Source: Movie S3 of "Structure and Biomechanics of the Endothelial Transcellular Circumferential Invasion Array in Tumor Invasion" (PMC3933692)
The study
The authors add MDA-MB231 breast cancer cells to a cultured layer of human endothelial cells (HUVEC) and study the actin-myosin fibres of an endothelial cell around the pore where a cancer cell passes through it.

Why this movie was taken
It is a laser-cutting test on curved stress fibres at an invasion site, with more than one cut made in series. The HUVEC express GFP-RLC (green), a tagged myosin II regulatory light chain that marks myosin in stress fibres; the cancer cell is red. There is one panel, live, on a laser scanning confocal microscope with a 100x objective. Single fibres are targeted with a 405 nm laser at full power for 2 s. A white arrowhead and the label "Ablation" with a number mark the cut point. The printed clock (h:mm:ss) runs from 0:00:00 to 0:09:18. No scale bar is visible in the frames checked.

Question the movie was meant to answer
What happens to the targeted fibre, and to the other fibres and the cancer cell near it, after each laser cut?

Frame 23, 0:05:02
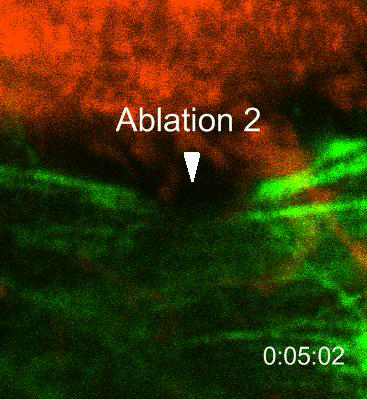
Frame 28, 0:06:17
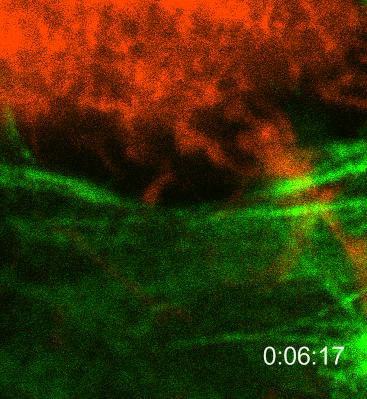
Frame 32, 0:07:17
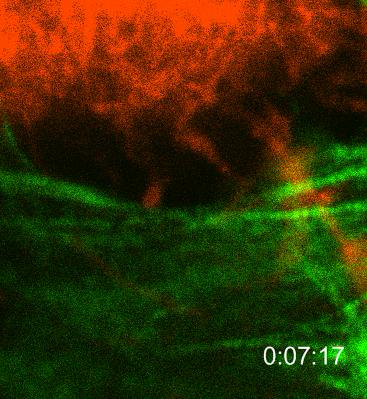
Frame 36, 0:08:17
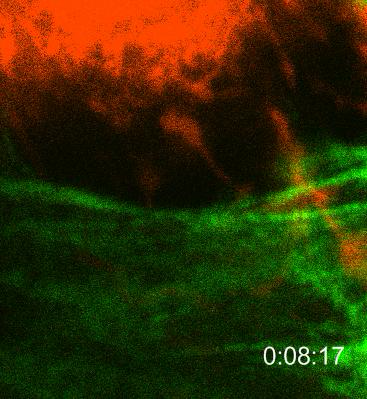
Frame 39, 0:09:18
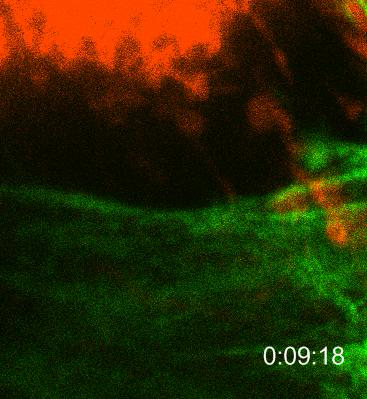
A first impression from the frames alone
The cancer cell withdraws from the endothelial edge after the second cut, after a delay, instead of advancing into the opening. Seen: the cancer cell still has broad dim cytoplasm near the margin at 0:06:32. From about 0:06:47 this clears, and by 0:09:18 the edge of the bright body lies much farther from the endothelial margin, with only strands and rounded remnants between. Defocus is the obvious objection, but the first half gives a rough internal comparison. Between about 0:02:50 and 0:04:52 the endothelial fibres also blur and the cancer body also brightens, yet cancer signal near the margin fills in rather than clears. Similar blur with the opposite peripheral change makes real retraction more likely, although the two drifts need not be the same. Inference: the cell may lose grip when the rim slackens, round up through its own contractility, or react to 405 nm damage. The delay of well over a minute suits an active response better than elastic recoil. The background leads one to expect release or advance, not withdrawal.

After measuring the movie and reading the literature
Cancer cell pulls back after laser cutting
In one film an invading cancer cell drew back from the rim of a blood-vessel cell about two minutes after the second of two laser cuts, and a second filmed cell shrank for a while after its single cut, mostly on the side away from it, but without any uncut comparison the cause is unknown and light damage is possible.

No z-stack, sham pulse or matched uncut cell exists in these files, so the cause of what follows is untested.

What is seen: after cut 2, though not after cut 1 (1 of 2 cuts, one cell), the cancer cell's dim skirt clears and its bright body separates from the endothelial rim. The gap grows from 43-67 to 103-116 pixels between 6:32 and 9:18, about 2-3 micrometres by an eye-matched scale. The fast phase begins 129-144 s after the cut; a slower central widening precedes it.

Focus is the main objection. Frames 20 and 21 carry one clock time but different focus, and that correction moved the red edge 12-22 pixels. The first reader's internal comparison is therefore weak, and most of the apparent advance after cut 1 was drift. In favour of real retraction, the displacement is larger, endothelial detail falls only mildly, and one measured strand thins from 37 to 13 pixels in the gap while strands bead. Against it, the same strand does not narrow below the rim, the body brightens as if the plane rose, and part of the gap is the margin moving. I put real retraction at about 80%, likely exaggerated by focus.

Movie S4, the only other cut with a cancer cell, gives a related but weaker result. A tongue shows on the cut side, then cell area falls 14% below its pre-cut value by 135-145 s. The right edge, away from the cut, retreats most, 8-12 of 56 pixels being field drift. By five to seven minutes area has largely recovered, and summed red follows the same dip, so movement through the plane may contribute. In total, 2 of 3 cuts in 2 cells were followed by some retreat.

That retreat is not confined to the cut favours a general response. Light or laser damage leads at about 40%, with spontaneous shape change (25%) and loss of grip on a slack rim (15%) open. S1 and S2 are uncut but filmed every four minutes; S5 has no cancer cell.

The nearest opened work is blue-light neurite retraction (PMC6890775); fibroblasts lose spread area after illumination, but more slowly and after relaxing (PMC4686977). The source describes only endothelial fibres. Fig. 5A stops before cut 2; Fig. 5B prints the S4 cell bulging and later standing off without comment. Gaps are common in its Fig. 4. Only the setting is new. Equal pulses beside the fibre, with z-stacks, would decide.

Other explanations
Focus change alone: about 15-20%. For: body brightens, margin dims, a known refocus moved the edge 12-22 px, strand not narrower below the rim. Against: displacement about 50 px, strand narrowing and beading in the gap, dim under-endothelium strands still visible to f38-39. Would be settled by a z-stack.
If retraction is real: (a) light or damage response, about half of that (40% overall). (b) Spontaneous shape change or completion of passage, about 25% overall. For: uncut cells in S1 and S2 change shape and gaps occur in over 84% of invasions. Against: similar lag in two movies, but n = 2. (c) Loss of grip or a tension cue when the rim slackens, about 15% overall. For: follows the cut, margin moves away. Against: nothing after cut 1, and S4 retreats most on the uncut side.

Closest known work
Nearest opened: PMC6890775 (passages): a focused 473 nm spot makes N2a neurites retract within 10 min, less with blebbistatin, leaving residues. Same: focused short-wavelength light, retraction, remnants. Differs: long illumination, neurites, no endothelium, no cut.
PMC4686977 (passages): fluorescence illumination of fibroblasts, then reduced spread area. Differs: force relaxes first and shape changes take 15-30 min, which is slower than here and speaks against simple equivalence.
PMC8718804 (passages): blue light lowers PC3 motility; no acute retraction in passages read.
PMC3933692 (source, opened): same data; gaps and fibre replacement, no account of withdrawal.
PMC10238207, PMC3634075: listings only, not opened.
Left as new: only the setting, a cancer cell withdrawing from a laser-cut endothelial rim (1 of 2 cuts here). My ten searches (32-34 and repeats within them) found no such report, which is a limited search.

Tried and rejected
First-half versus second-half blur as proof against defocus: rejected (f20-f21 refocus). Bleaching: rejected. Stage drift: a 3-4.6 px step, too small. A directed flinch from the cut: not supported by S4. S4 radial profiles at several angles, the lower-edge row, and the right green-rim position failed (jumps, nucleus, lettering, picture border) and are not used. Late S4 registration is unreliable as structures remodel. Detachment versus lifting cannot be told from one plane.

